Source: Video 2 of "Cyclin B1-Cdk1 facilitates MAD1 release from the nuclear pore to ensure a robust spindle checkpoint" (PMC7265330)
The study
The authors study how cyclin B1, the partner of the mitotic kinase Cdk1, is directed to particular places in human cells around mitosis, and what its interaction with the spindle checkpoint protein MAD1 does. They use gene-edited human RPE1 cells (retinal pigment epithelial) and live imaging.

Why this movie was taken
It is one of three matched movies, one of the parental line and two of independent mutant clones. This is clone 7D2, in which both MAD1 alleles carry E53K/E56K, a charge swap of two acidic residues in the region being tested for contact with cyclin B1. No drug treatment is mentioned. One allele of cyclin B1 is tagged with Venus and one allele of MAD2, a checkpoint protein that binds MAD1, with Ruby. Left panel: cyclin B1-Venus (grey). Middle: Ruby-MAD2 (grey). Right: merge, cyclin B1 green, MAD2 red. Spinning disk confocal, one image every 2 min; the printed clock runs from 00:00:00 to 00:49:59. No scale bar is visible. The play-button icon is an overlay.

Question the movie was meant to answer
Where are cyclin B1 and MAD2 in this MAD1 mutant cell over time around mitosis, and do the two proteins show the same or different patterns?

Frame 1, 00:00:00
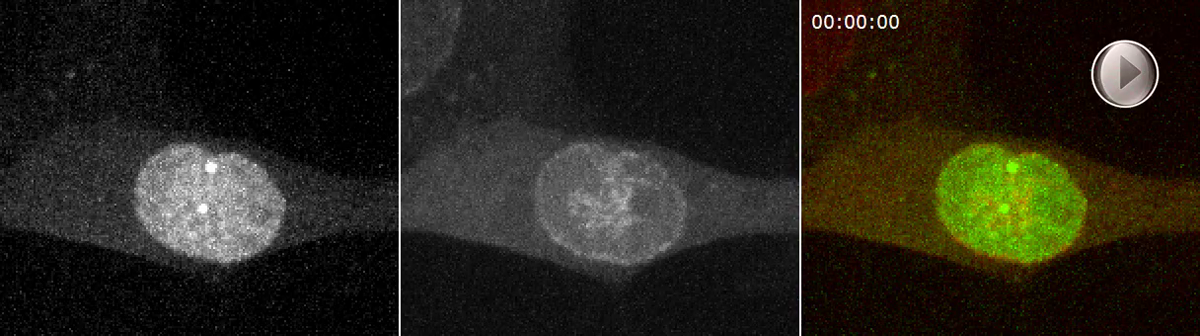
This human RPE1 cell is in late prophase, just before nuclear envelope breakdown. Cyclin B1 activates Cdk1, the kinase that drives mitotic entry. In other work it is mostly cytoplasmic in G2, gathers on centrosomes, and is rapidly imported into the nucleus in prophase. Here cyclin B1-Venus is far more concentrated in the nucleus than in the cytoplasm, so import is well advanced and the envelope still holds it in. Its two brightest foci are almost certainly the duplicated centrosomes, already separated; one lies at a notch in the nucleus, probably where microtubules and dynein indent the envelope.

MAD2 partners MAD1, which anchors at nuclear pores in interphase and later at unattached kinetochores, where MAD2 is converted into an inhibitor of anaphase. Ruby-MAD2 still marks the nuclear rim, consistent with pore binding, plus an irregular central patch that may be envelope folded beneath the centrosomes or nucleoplasmic MAD2. A neighbouring nucleus has a MAD2 rim but little cyclin B1, as expected for interphase.

The E53K/E56K mutation tests whether MAD1's acidic patch directs cyclin B1. The next questions are when MAD2 leaves the pores, and whether cyclin B1 joins it at kinetochores. Nuclear entry and centrosome binding of cyclin B1 evidently do not require the intact patch.

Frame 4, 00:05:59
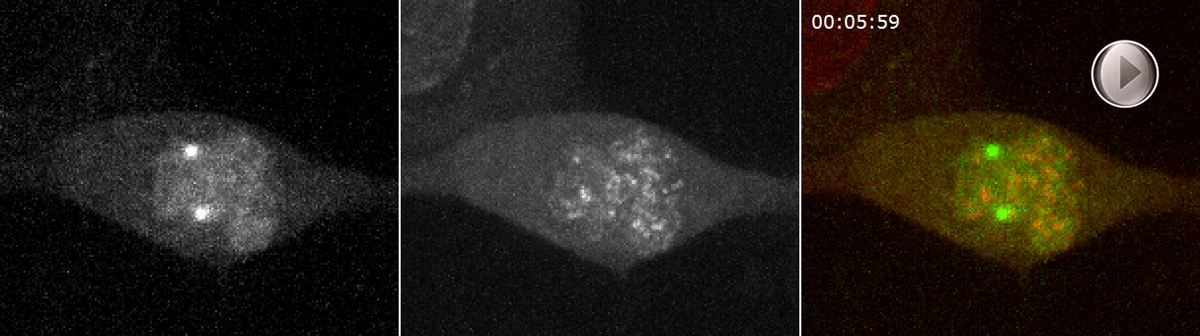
The cell breaks down its nuclear envelope and enters prometaphase. The notch beside one centrosome deepens into a cleft by about 4 min, supporting the idea that microtubules and dynein pull on the envelope. Cyclin B1 dims in nucleus and cytoplasm together until then, staying about 3.5 times higher in the nucleus, so the envelope still holds it. By 00:05:59 the boundary has blurred and the ratio is about 2.4, probably by mixing into the cytoplasm. The centrosomes nearly double their separation in that last 2 min, and the cell body begins to round up.

MAD2 keeps its nuclear rim and diffuse inner patches through 00:03:59 and forms bright puncta, almost certainly unattached kinetochores, only as the envelope fails. Mutant MAD1 can therefore bring MAD2 there, but here loading waits for envelope breakdown although cyclin B1 already fills the nucleus.

Cyclin B1 shows no obvious matching puncta, although unattached kinetochores recruit it in other work (PMC6446853). It is only slightly raised on average at MAD2 sites. This fits a need for MAD1's acidic patch, but the haze around the chromosomes, from incomplete mixing or chromatin binding, hides weak recruitment.

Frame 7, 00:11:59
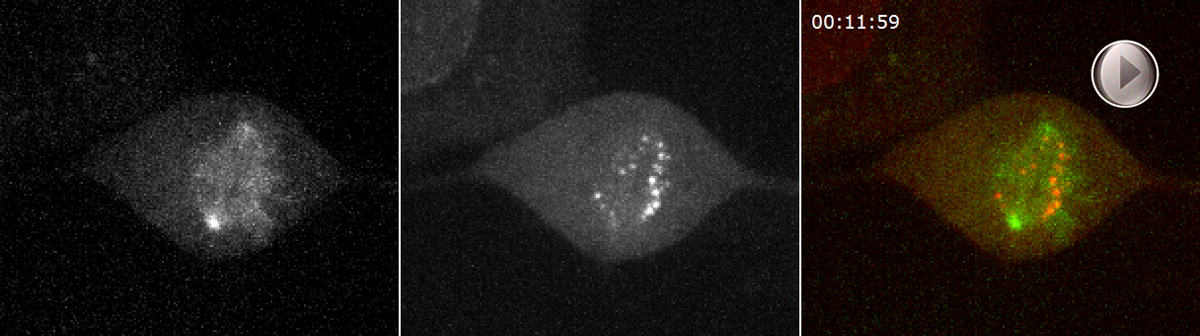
The cell builds a bipolar spindle and its kinetochores start capturing microtubules. The centrosomes move apart steadily, ending about 1.6 times as far apart as at 00:05:59, while the cell keeps rounding up. MAD2 puncta drop from a dense cluster to perhaps 15-20. By 00:09:59 many flank the pole-to-pole axis, suggesting the kinetochore ring known around early spindles, and the brightest now line one side. Attached kinetochores probably lose MAD2 through dynein stripping. Faint MAD2 near the lower pole fits that transport, and mutant MAD1 seems not to block this release.

Cyclin B1 still has no obvious row of puncta matching the bright MAD2-positive kinetochores, though it is faintly raised at several of them. Recruitment therefore looks weak rather than absent. Its haze persists between the poles minutes after envelope breakdown, so incomplete mixing is now unlikely; spindle or chromatin binding fits better, especially as diffuse MAD2 shows little such enrichment. The upper centrosome dims abruptly only at 00:11:59, possibly by tilting out of focus, so cyclin B1 loss cannot be concluded.

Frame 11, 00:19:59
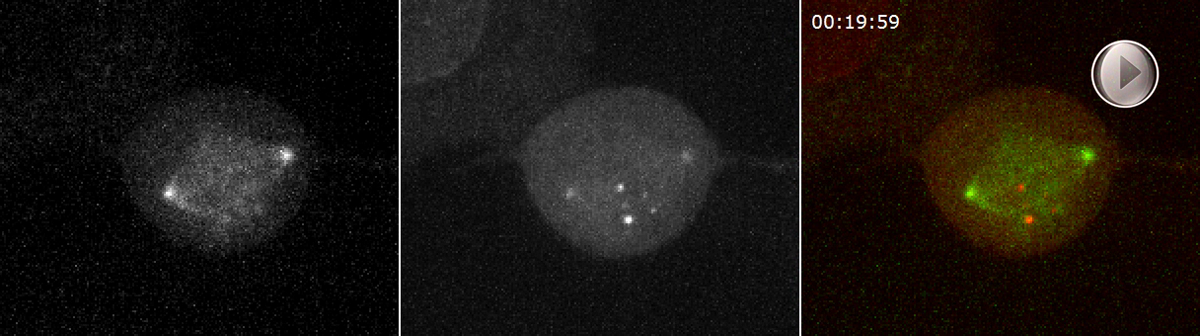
The cell is nearing metaphase but still has a few unsatisfied kinetochores. Bright MAD2 puncta fall to about ten by 00:13:59 and two by 00:17:59; two bright and a few weak ones remain at 00:19:59, probably on chromosomes still attaching. Faint MAD2 now marks both centrosomes, strengthening the case for dynein stripping. Whole-cell cyclin B1 signal drifts down only slowly, by about 15% in 8 min against 9% for diffuse Ruby-MAD2; bleaching could explain this, as expected while the checkpoint restrains the APC/C.

The spindle turns by about 50 degrees, fastest between 00:13:59 and 00:15:59, and lengthens by roughly a quarter while the cell rounds up. Cortical dynein pulling on astral microtubules is the likely driver. The dim centrosome recovers cyclin B1 signal by 00:13:59, supporting a focus effect, and the haze takes a spindle shape.

Cyclin B1 recruitment to kinetochores is clearest now: faint foci coincide with the strongest MAD2 kinetochores at 00:15:59 and 00:17:59. One bright MAD2 kinetochore at 00:19:59 has none, so constant bleed-through from the Ruby channel is unlikely, although spindle fibres could contribute.

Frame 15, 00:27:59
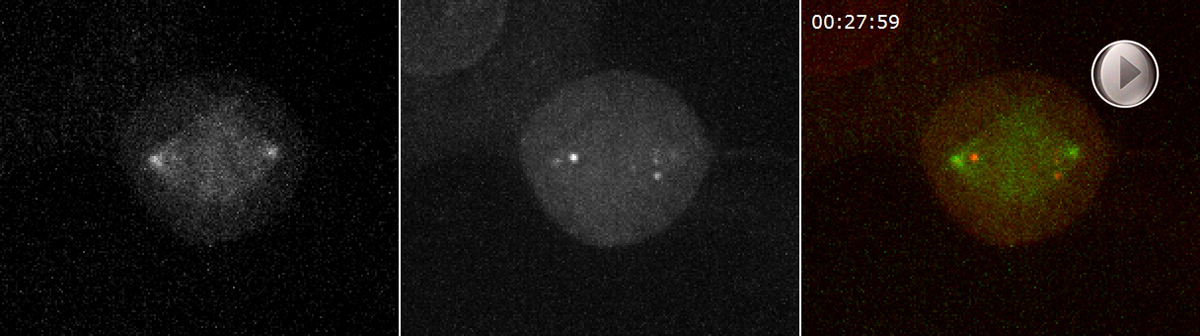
The cell keeps its checkpoint on because a few kinetochores still lack stable attachments, although most chromosomes have probably aligned. MAD2 is down to a close bright pair near the spindle's mid-zone at 00:21:59 and two separated puncta at 00:23:59. From 00:25:59 puncta lie just inside both poles, and by 00:27:59 one beside a pole is the brightest in the cell, with several weak ones near the other. These are probably kinetochores of polar chromosomes that have moved poleward or rolled into focus; dynein-carried MAD2 could explain the weak ones.

Cyclin B1 now forms a broad band across the spindle equator, clearest at 00:23:59–00:25:59. This favours chromosome binding, known for human cyclin B1 in metaphase (PMC3594322), in addition to spindle binding. At MAD2 kinetochores cyclin B1 is undetectable at 00:25:59, then faintly raised at the two brightest at 00:27:59, so recruitment is weak and variable. Its pole signal fades unevenly, but focus or bleaching could explain that, so destruction is not established.

The spindle turns only slightly and nearly keeps its length, with no sign of anaphase.

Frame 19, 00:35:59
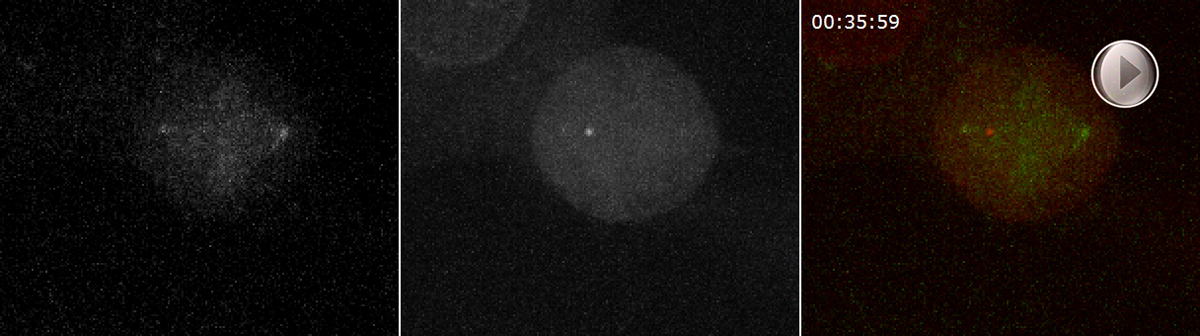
The cell holds in metaphase with its checkpoint down to what looks like one last unsatisfied kinetochore. MAD2 puncta near one pole drop out, apart from a weak one at 00:33:59, but a single bright kinetochore persists inside the other pole, edging from about a third to two-fifths of the way to the equator. Its MAD2 dims by about half at 00:35:59; that may be stripping as microtubules attach, or only a focus shift.

Cyclin B1 now falls faster, losing about 10% per frame where it lost about 5% before, or roughly a third in 8 min; diffuse Ruby-MAD2 loses only about 15%. Steady bleaching or defocus of the whole cell would not produce that break. Slow APC/C-driven destruction under a weakening checkpoint is therefore plausible, starting while a kinetochore still carries bright MAD2. The centrosomes dim alternately, and one recovers at 00:33:59, so spindle tilt contributes there.

The remaining cyclin B1 keeps an equatorial band, supporting binding to aligned chromosomes. It is faintly raised at the bright MAD2 kinetochore at 00:31:59 and 00:33:59, again fitting weak recruitment. The cell shows no elongation that would suggest anaphase.

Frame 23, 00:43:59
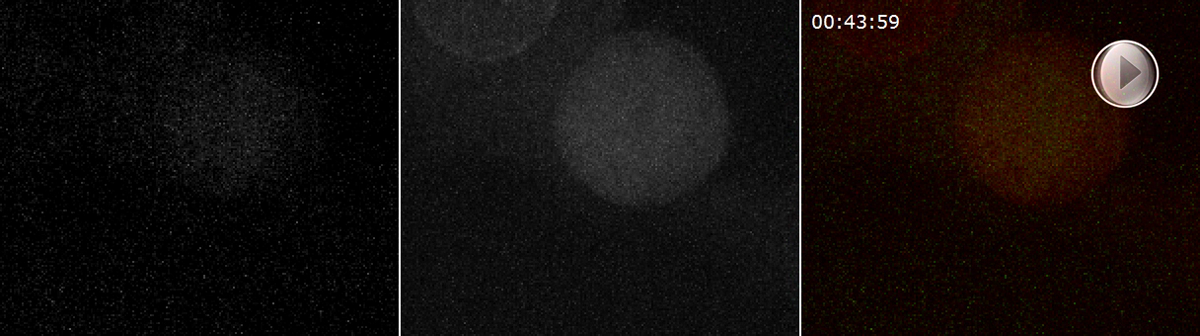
The cell satisfies its last visible kinetochore, and its checkpoint probably switches off. The kinetochore's MAD2 recovers at 00:37:59, so the earlier dip was probably focus or incomplete attachment. Its slow drift from the pole then speeds up, from nearly half way to about three-quarters of the way to the equator by 00:41:59, while its MAD2 falls by about half every 2 min; no punctum remains at 00:43:59. That coupling fits a polar chromosome congressing as it gains microtubules. A diffuse MAD2 patch at the nearby pole at 00:41:59 supports dynein stripping onto the spindle.

Cyclin B1 loss accelerates just as this MAD2 fades, from about 7% in the first 2 min to 25% in the last, and by 00:43:59 about a third of the 00:27:59 level remains, as a haze without clear poles or band. Diffuse Ruby-MAD2 falls only about 3% per frame and steady bleaching would not speed up, so APC/C-driven destruction is now the best explanation. Both poles and the kinetochore disappear together in the last frame, so a focus shift may sharpen that step. The other centrosome's earlier loss, by 00:39:59, is probably spindle tilt.

Cyclin B1 at the kinetochore is faint at 00:37:59 and undetectable at 00:39:59. The cell is still round; anaphase may be near, but the chromosomes are unlabelled.

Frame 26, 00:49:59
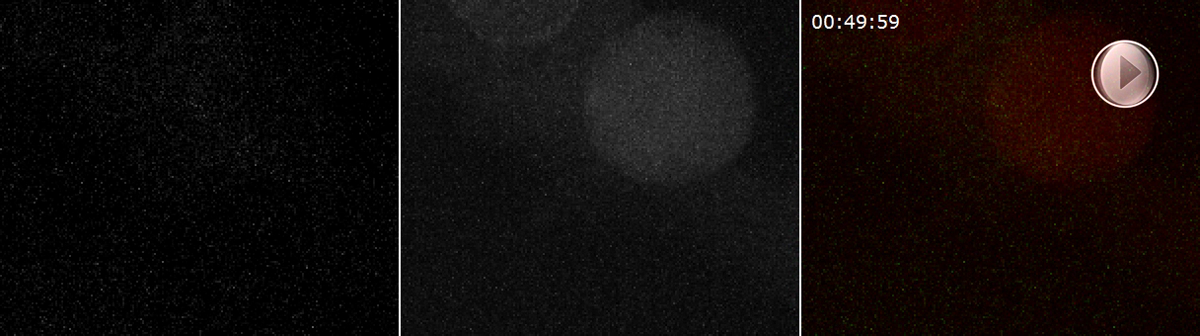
The cell finishes destroying its detectable cyclin B1 with its checkpoint still off. The remaining haze loses about a third or more every 2 min, to about an eighth of the 00:27:59 level at 00:47:59, and at 00:49:59 the cell no longer stands out; diffuse Ruby-MAD2 falls only about 12%. This fits continuing APC/C activity, although such weak Venus signal cannot show that cyclin B1 is gone completely. No kinetochore regains a MAD2 punctum; a weak patch at 00:45:59 lies where the nearer pole lay at 00:41:59, so it is probably MAD2 left at that pole.

Falling Cdk1 activity should permit anaphase, yet the cell shows no elongation or furrow. It may have only just entered anaphase, or be dividing along a tilted axis; without a chromosome marker, neither can be confirmed.

Across the movie, mutant MAD1 supports MAD2 loading and release, and fast cyclin B1 destruction begins only as the last visible kinetochore clears. Cyclin B1 behaves differently, favouring centrosomes, spindle and equator, with only weak kinetochore recruitment. In the matched parental cell, MAD2 puncta already dot the intact nucleus and cyclin B1 marks the same kinetochores plainly, which supports linking both differences to E53K/E56K.

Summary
Nuclear import of cyclin B1-Cdk1 drives mitotic entry; MAD2 on unattached kinetochores then restrains the APC/C, and attachment releases that brake, allowing cyclin B1 destruction. At 00:00:00 this cell has cyclin B1 in its nucleus and on two probable centrosomes, while MAD2 marks the nuclear rim and a central patch. MAD2 keeps that pattern through 00:03:59; only as the nuclear envelope breaks down, by about 00:05:59, does it form many puncta, almost certainly kinetochores. As the spindle forms and turns, the puncta fall from 15-20 at 00:11:59 to two bright ones at 00:17:59. Cyclin B1 stays on the poles and spindle and later forms an equatorial band. From 00:25:59 MAD2-positive kinetochores lie near the poles; the last edges inward from about 00:33:59, moves faster toward the equator after 00:37:59 and clears by 00:43:59. Cyclin B1 loss doubles in rate after 00:27:59 and accelerates again after 00:37:59; about a third of the 00:27:59 level remains at 00:43:59 and the cell no longer stands out at 00:49:59, while most diffuse MAD2 persists. The cell is still round at 00:49:59; anaphase was not seen.

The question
The two proteins show mostly different patterns. Cyclin B1 fills the prophase nucleus and favours centrosomes, spindle and equator; MAD2 goes from nuclear rim to kinetochores, with weak signal at poles. Kinetochore recruitment of cyclin B1 looks weak, not absent: it is slightly raised on average at MAD2 kinetochores, most clearly at 00:15:59 and 00:17:59, yet undetectable at some bright ones (00:25:59). The matched movies give the contrast. In the parental cell, MAD2 puncta already dot the bounded nucleus at 00:00:00 and cyclin B1 stands out on the same kinetochores; the second mutant clone resembles this one, with a MAD2 rim until breakdown and little cyclin B1 at kinetochores. This supports E53K/E56K as the cause of late MAD2 loading and weak cyclin B1 recruitment, although each line is represented by one cell. Related MAD1 charge-swap mutations abolish cyclin B1 binding (PMC7298293).

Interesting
1. Cyclin B1 falls by about 10% per frame between 00:27:59 and 00:37:59 while a bright MAD2-positive kinetochore remains. In the parental cell, whose kinetochores keep MAD2, cyclin B1 and an interphase neighbour both fade by only about 4% per frame. One kinetochore may only partly restrain the APC/C, as graded checkpoint models propose. Confidence is moderate because illumination may differ between movies. Test: quantify total Venus against non-degradable cyclin B1-Venus and a proteasome-inhibited control.

2. The last MAD2-positive kinetochore leaves the pole slowly, then moves equatorward faster as it loses MAD2. This suggests late congression of a polar chromosome. I am fairly confident of the coupling. Slow attachment is unlikely to be a general mutant effect: the second clone clears almost all MAD2 by about 30 min, while the parental cell still has about seven puncta at 00:49:59. Test: label chromosomes and centromeres, and time congression in many parental and mutant cells.

3. MAD2 reaches kinetochores only at envelope breakdown here and in the second clone, but earlier in the parental cell. Cyclin B1 bound to MAD1's acidic patch may help release MAD1–MAD2 from nuclear pores. Confidence is moderate: the parental movie may start at a later stage of prophase. Test: time MAD2 loading against a marker of envelope permeability in many cells.

